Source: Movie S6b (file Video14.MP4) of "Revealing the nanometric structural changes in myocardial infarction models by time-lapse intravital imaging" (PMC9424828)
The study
The authors image beating hearts of living mice by two-photon microscopy, with a tissue stabilizer and ECG synchronization, to follow subcellular structures of heart muscle cells in healthy mice and in a myocardial infarction (MI) model. MI was made by ligating the left anterior descending artery and studied 1 day later.

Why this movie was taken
It follows the shape of nuclei during contraction cycles in the MI model; the text cites it for the infarct region. Nuclei were labelled with injected Hoechst. The frames show not raw fluorescence but a gallery of yellow outlines, apparently segmented nuclei, in a numbered grid (columns 1-7, rows 1-3). The grid ordering is not explained. A colour bar marks time; the printed clock runs from 0 to 9.966 s over 300 frames (about 0.033 s apart). Scale bar 15 µm. Whether this sequence was ECG-triggered is not stated.

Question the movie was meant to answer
How do the shapes of nuclei behave over contraction cycles in the infarcted heart?

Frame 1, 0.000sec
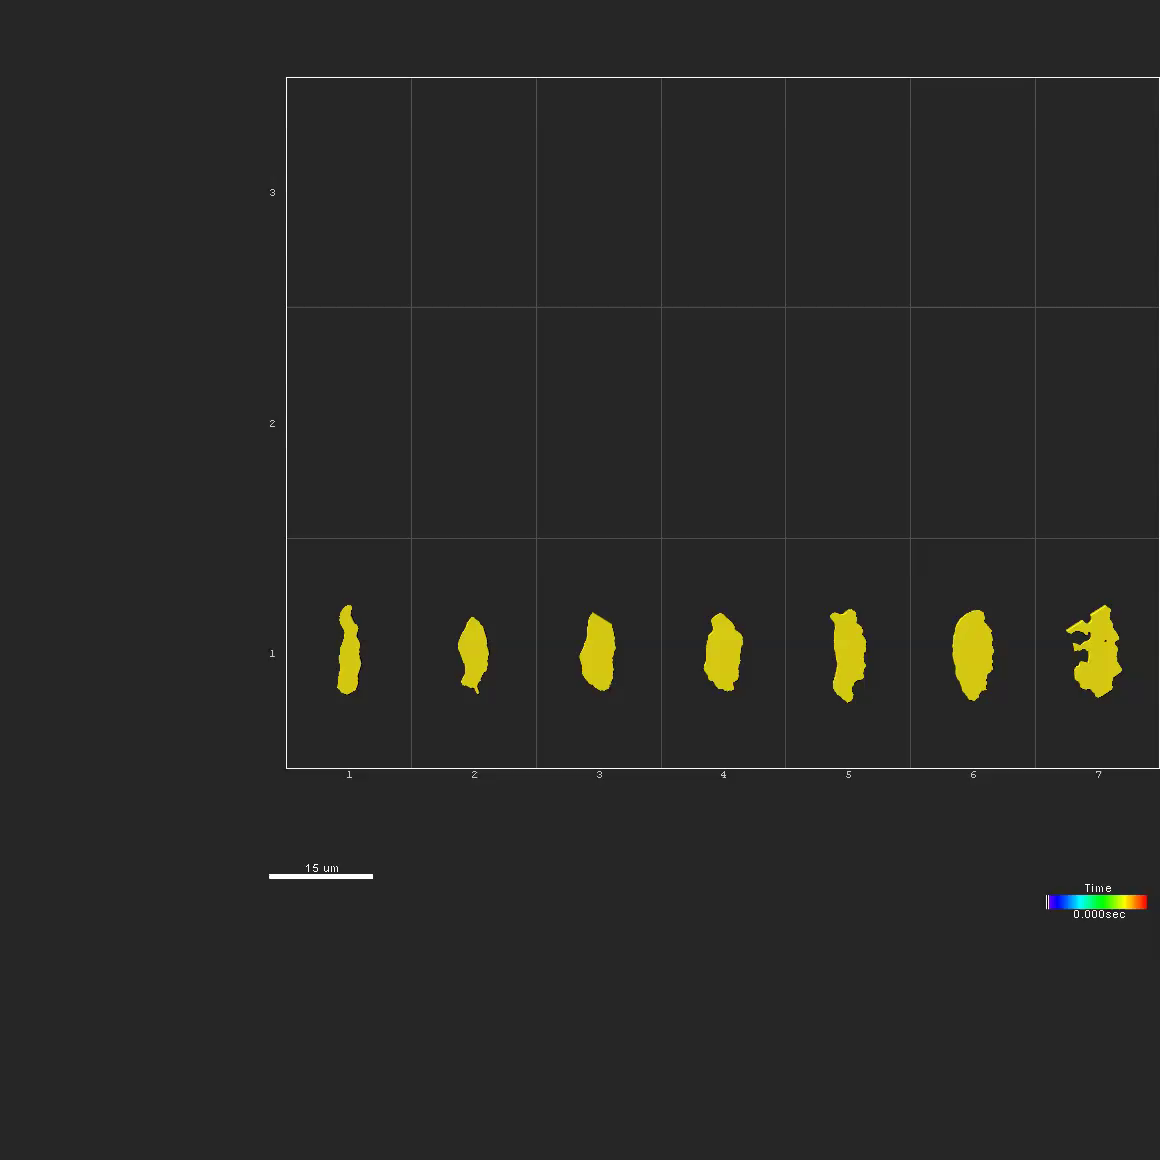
These are nuclei of the left ventricular wall one day after its main artery was tied off, in tissue the study's text places in the infarct. In healthy muscle, each cardiomyocyte nucleus lies among the myofibrils inside a cage of microtubules. In isolated beating myocytes, sarcomere shortening of about 11% shortens the nucleus by about 7% and widens it, and relaxation restores it; this transfer largely survives loss of the envelope's LINC complexes (PMC12611788). Other work shows that ischaemic muscle loses force within minutes and is then stretched by the surviving wall (PMC9579492), so infarct nuclei would probably be deformed passively. The movie asks what shape changes remain. An anaesthetised mouse heart typically beats several times a second, leaving only a few frames per beat.

At time zero, seven nuclei are detected, most of them elongated, about 11–13 µm long and 3–6 µm wide, which suits cardiomyocytes. Hoechst marks every cell type, however, so the thinnest could be endothelial cells or fibroblasts. The seventh has a deeply notched border, which might reflect breaking-up chromatin, but patchy dye or tissue motion during scanning could equally fray the segmented outline. Their shared alignment may come from the gallery layout, so it does not establish fibre direction, and one frame cannot give the contraction phase.

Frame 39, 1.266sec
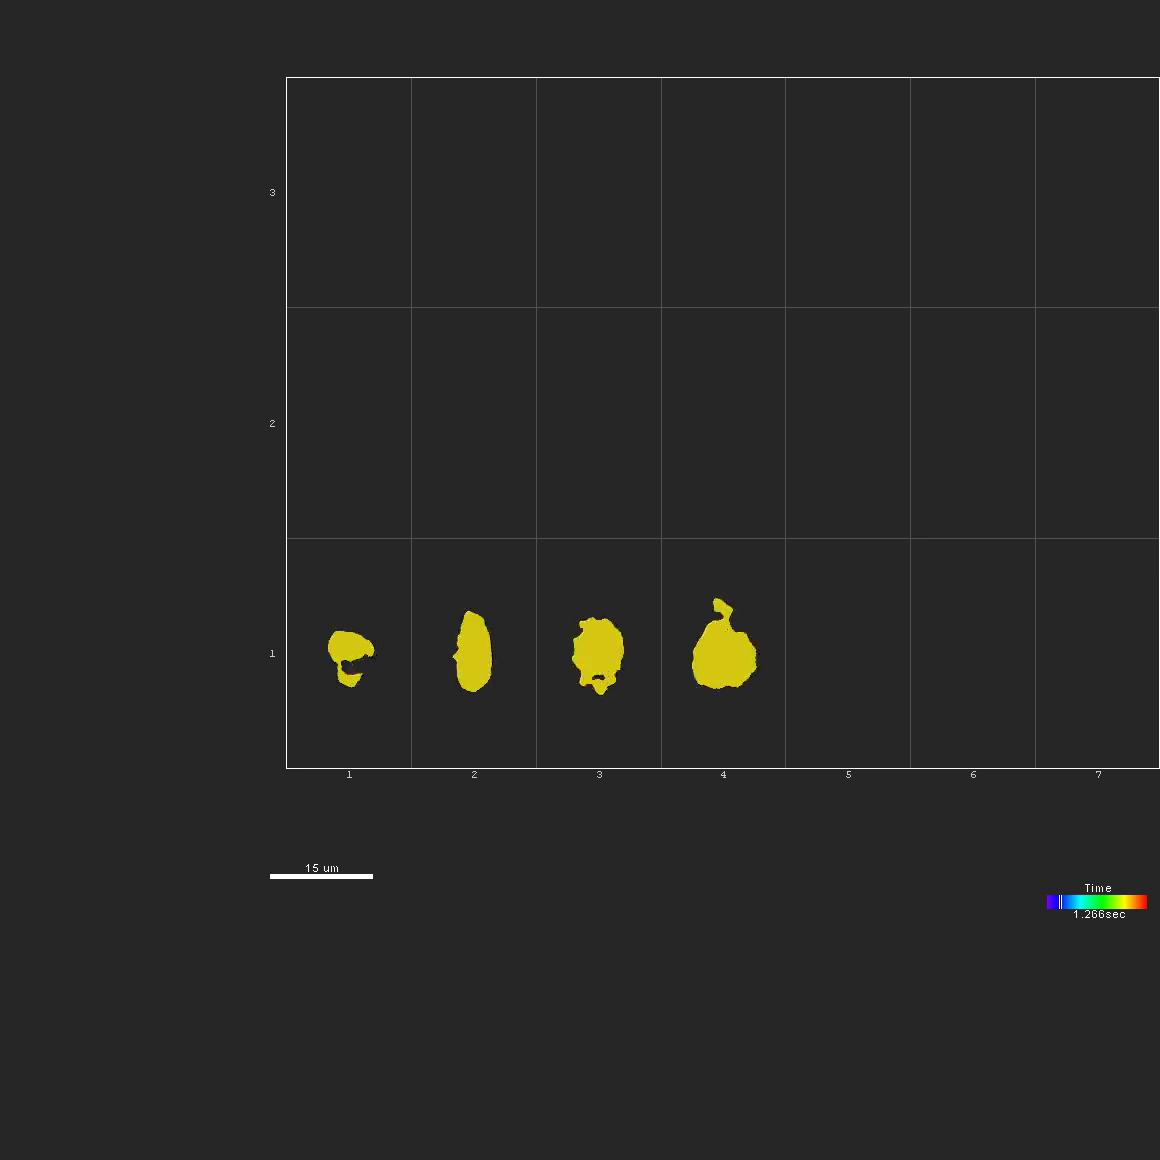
The infarcted wall is carried through the imaging plane in a repeating cycle of roughly half a second, and the nuclear profiles change with it. Slender nuclei, typically about 13 by 5 µm at the start and again near 0.5 and 1.0 s, become short and broad, about 8–10 by 6 µm, by 0.7 s and again by now. Between these come abrupt long phases, near 0.3 and 0.9 s, with profiles above 20 µm. Detections swing alongside: eight near 0.57 s, two at 0.83 s, nine at 1.03 s and four now. Nuclei cannot dissolve and re-form this fast, so they slip out of the thin optical section or blur past detection.

Two cycles a second is slow for a mouse heart. In another ventilated-mouse study the heart beat at about 5 Hz and breathing ran at 2 Hz (PMC6079295), so ventilation is probably the driver, though a very slow heartbeat could look the same.

Trading length for width is what a squeezed nucleus would do, but scan-time distortion and different cutting planes could produce it too. The profiles look re-sorted by size in each frame, so no individual deformation can be read. Ragged borders come and go between smoother frames, which weakens my earlier suggestion of breaking-up chromatin.

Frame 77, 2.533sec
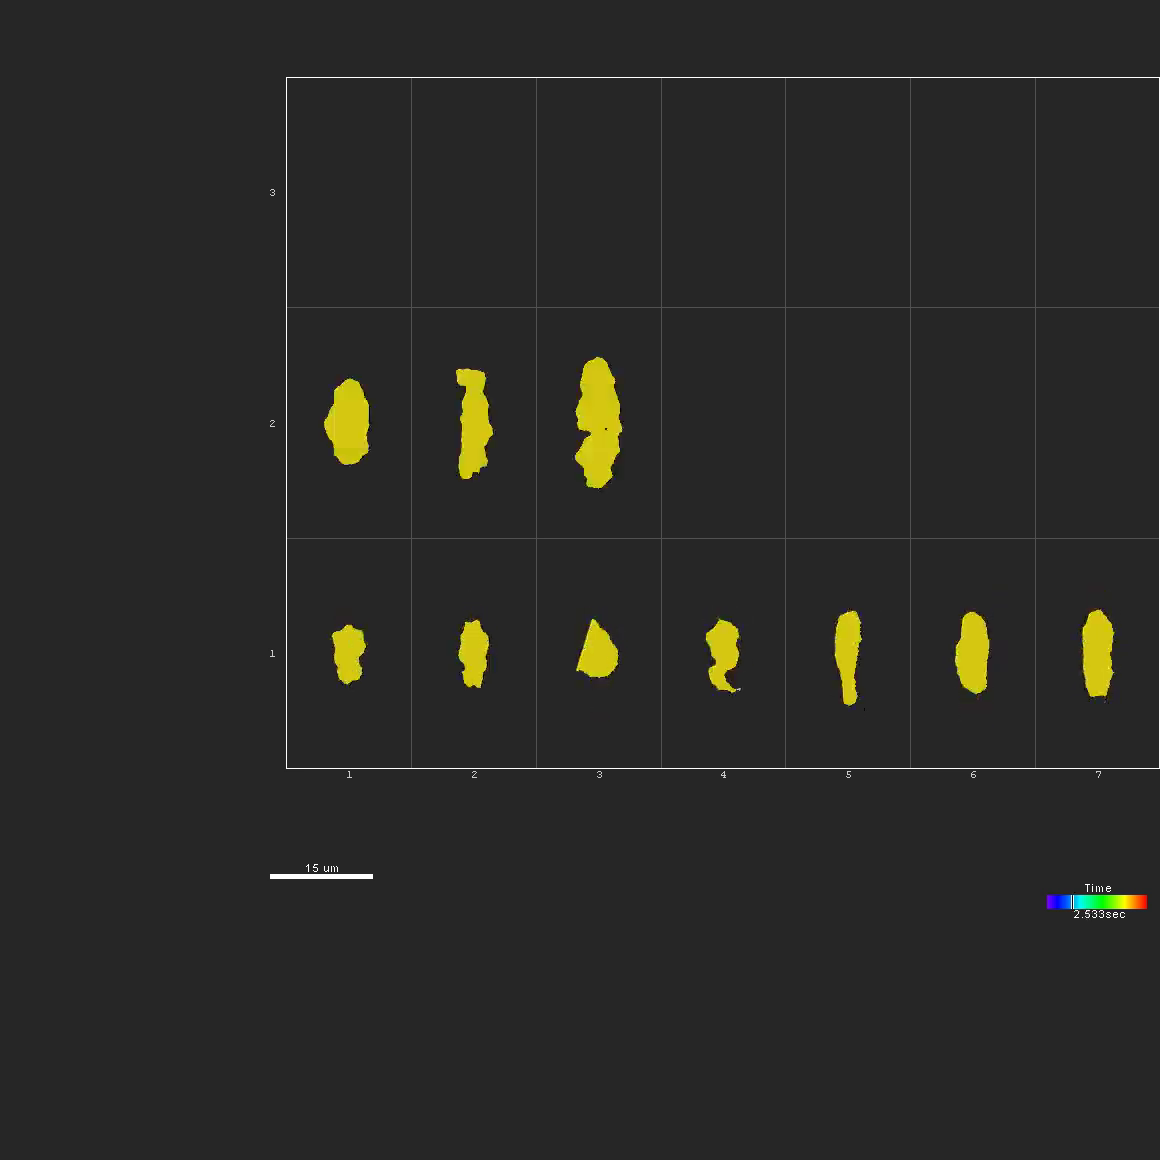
The wall repeats its half-second cycle, and the nuclei return to the slender state. Detections bottom out at two, three and two nuclei at 1.33, 1.83 and 2.33 s, evenly 0.5 s apart. Each low falls at or just before a long phase with profiles of about 20–28 µm. Slender nuclei, about 13 by 5 µm, then reappear near 1.5, 2.0 and 2.5 s, and shorten to about 8–11 µm in between. Such regular timing strengthens a ventilator, or less probably a very slow heartbeat, as the driver, and makes random drift unlikely.

Now ten nuclei are detected, most of them elongated, about 9–14 µm long and 4–6 µm wide, as expected of relaxed or passively stretched myocytes. The cycle is in the shape of the population; different nuclei may be sampled at each phase, so this is not proof that the broad ones recoiled.

The largest profile is about 19 µm long with a pinched waist. It could be two nuclei joined end to end in one outline, since most adult mouse cardiomyocytes are binucleate, or one nucleus smeared by motion. Smearing or merging could also explain a profile near 24 µm at about 1.9 s. One nucleus has a straight, oblique side, probably cut by the field edge, so outlines were probably rotated for display.

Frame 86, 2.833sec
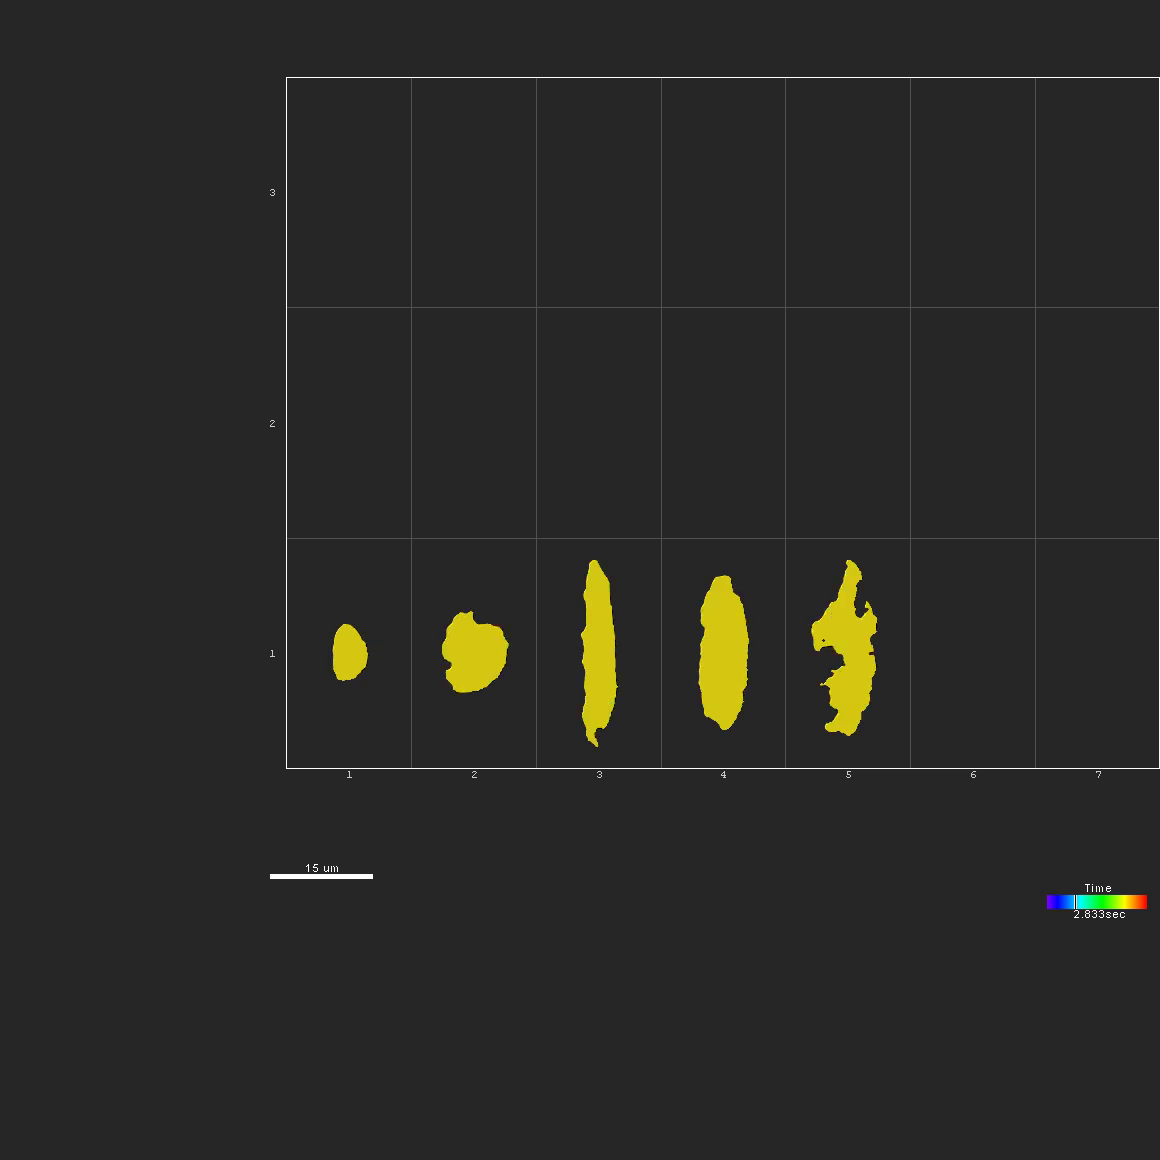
The wall runs through the next turn of its half-second cycle. From 2.53 to about 2.8 s the typical nucleus shortens from about 12 to 9–11 µm and widens from about 4.5 to 6 µm, while detections fall from ten to six. Then, within a frame step of about 0.03 s, only five remain, and three of those are about 22–27 µm long. The same order of slender, then compact, then suddenly long was seen in earlier cycles, and this long phase comes 0.5 s after the one at 2.33 s.

The compact phase may include real squeezing along the fibre. However, a shortening of 10–25% with widening of about a third is more than the 7% shortening measured in isolated beating myocytes (PMC12611788), so wall motion or a changing sample of nuclei probably adds to it.

A nucleus genuinely stretched to twice its length should become thinner, because its volume can hardly change that quickly. Yet one smooth profile measures about 22 by 7 µm, wider than most elongated nuclei seen earlier. Tissue travelling with the scan explains this better, and its smooth, waistless border makes two merged nuclei less likely. A compact nucleus appears alongside, so the lengthening is not uniform. Extreme lengths therefore probably report wall speed more than nuclear strain.

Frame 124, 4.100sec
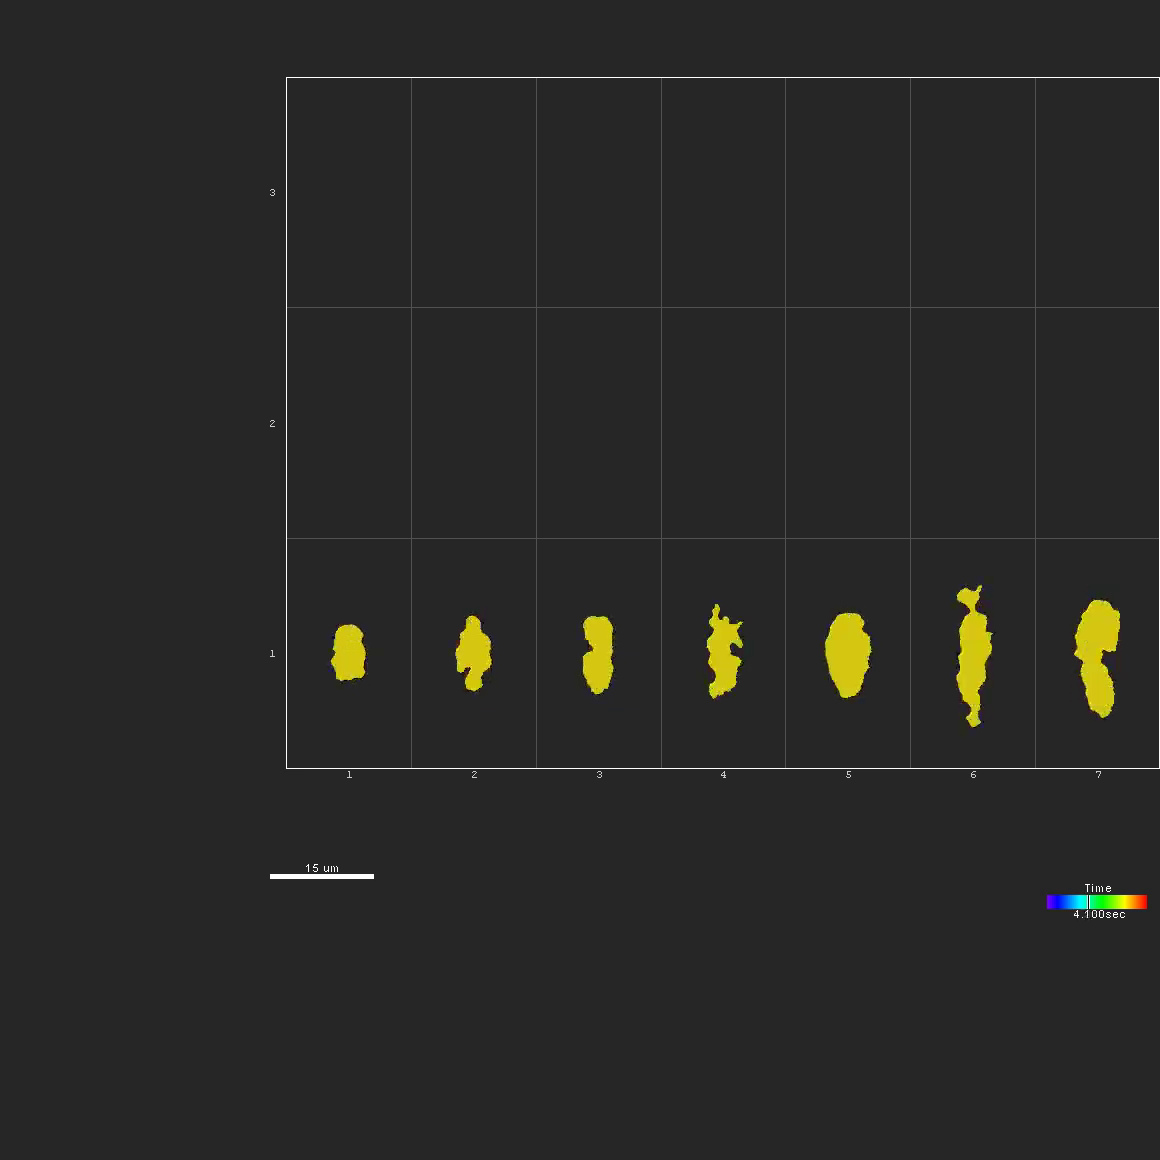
The wall completes two more turns of its cycle, and the long profiles come back each time. They last a few frames at 2.83 s, shorten to 19 µm or so by 3.03 s, and return at 3.37 s (up to about 29 µm) and 3.97 s (up to about 28 µm). Brief returns at intervals of 0.5–0.6 s fit fast wall movement once per cycle better than sustained stretch.

Between them the nuclei again trade length for width. Five broad, compact nuclei at 3.27 s give way, after the long phase, to five slender ones (about 11–18 by 4–5 µm) at 3.47 s, then to mostly compact ones at 3.67 s. This is what near-constant-volume nuclei would show if squeezed along the fibre and then released, and it follows the half-second cycle seen since the start. Different nuclei entering the optical section at each phase could still produce it.

Seven nuclei are detected now. The largest by area, 17 µm long, has two lobes of nearly whole-nucleus size, probably a merged pair, perhaps from one binucleate myocyte. Another is pinched yet only 11 µm long, so a waist alone does not indicate two nuclei. Smooth and ragged nuclei coexist, with no progressive breakdown.

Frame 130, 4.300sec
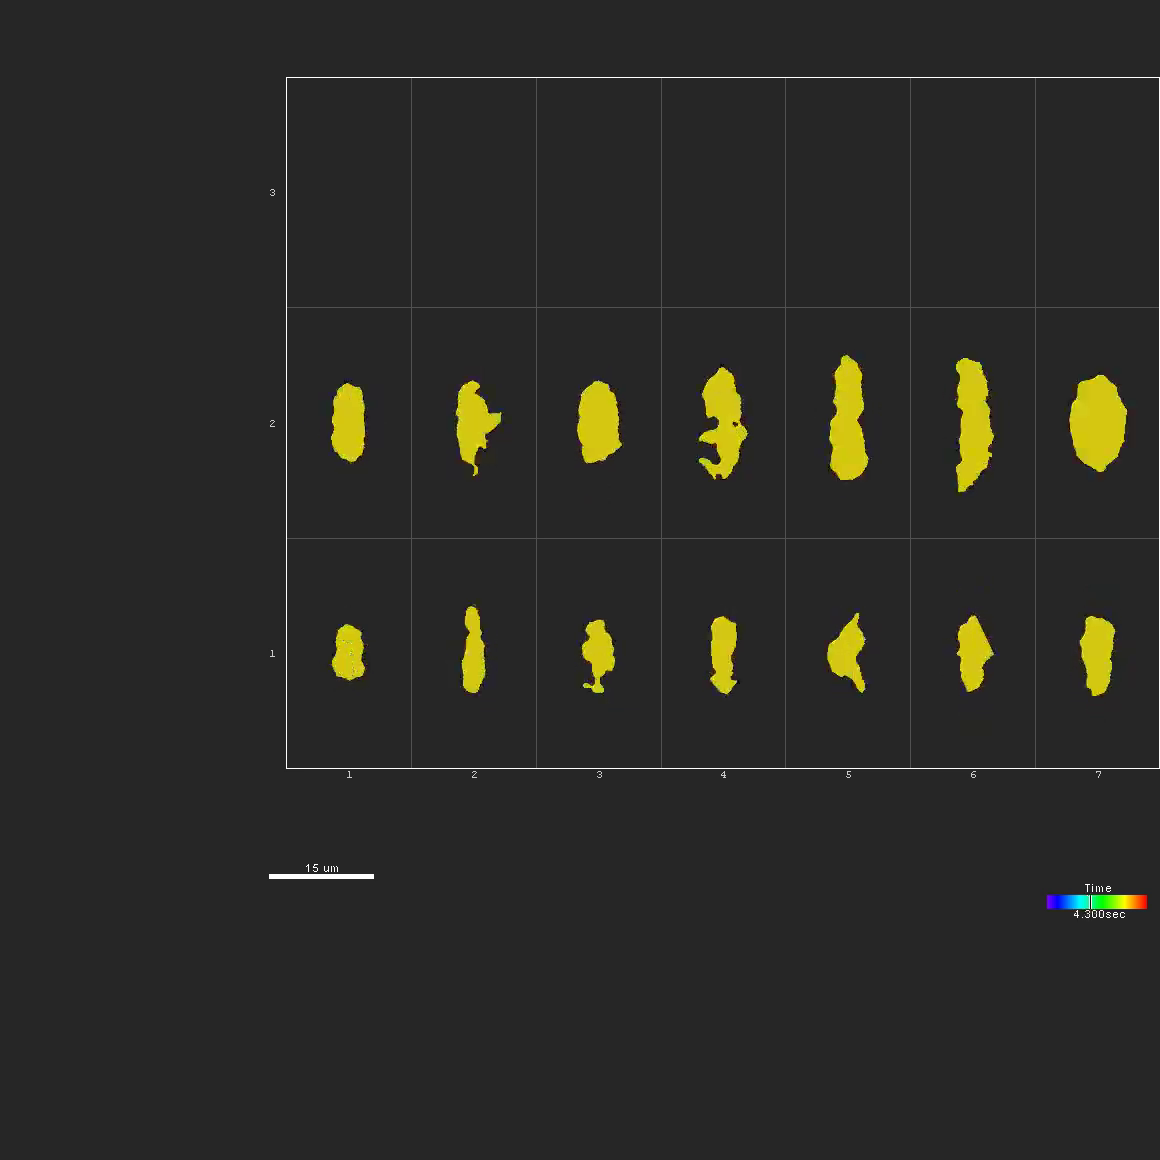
The infarcted wall probably enters a quieter phase: within one frame step detections jump from seven to 11, then stay at 12–14 until now, the most noted so far. At the 5–8 beats per second typical of anaesthetised mice, this roughly 0.17 s plateau would span most or all of a beat. That would suit weakly contracting infarct muscle, with some earlier large excursions due to breathing, but an unusually slow heart resting in diastole could look the same.

Over the last three frames, the broadest nucleus keeps a smooth oval profile, about 14 by 8–9 µm. If it is one nucleus, as its distinctive size suggests, it barely deforms over about 0.07 s. Slender and compact nuclei coexist with it, so much of the shape variety reflects different nuclei or cutting planes.

A similarly long, notched profile recurs throughout the plateau, so I dismissed raggedness too readily: patchy chromatin or clustered nuclei remain possible, though neither proves cell death.

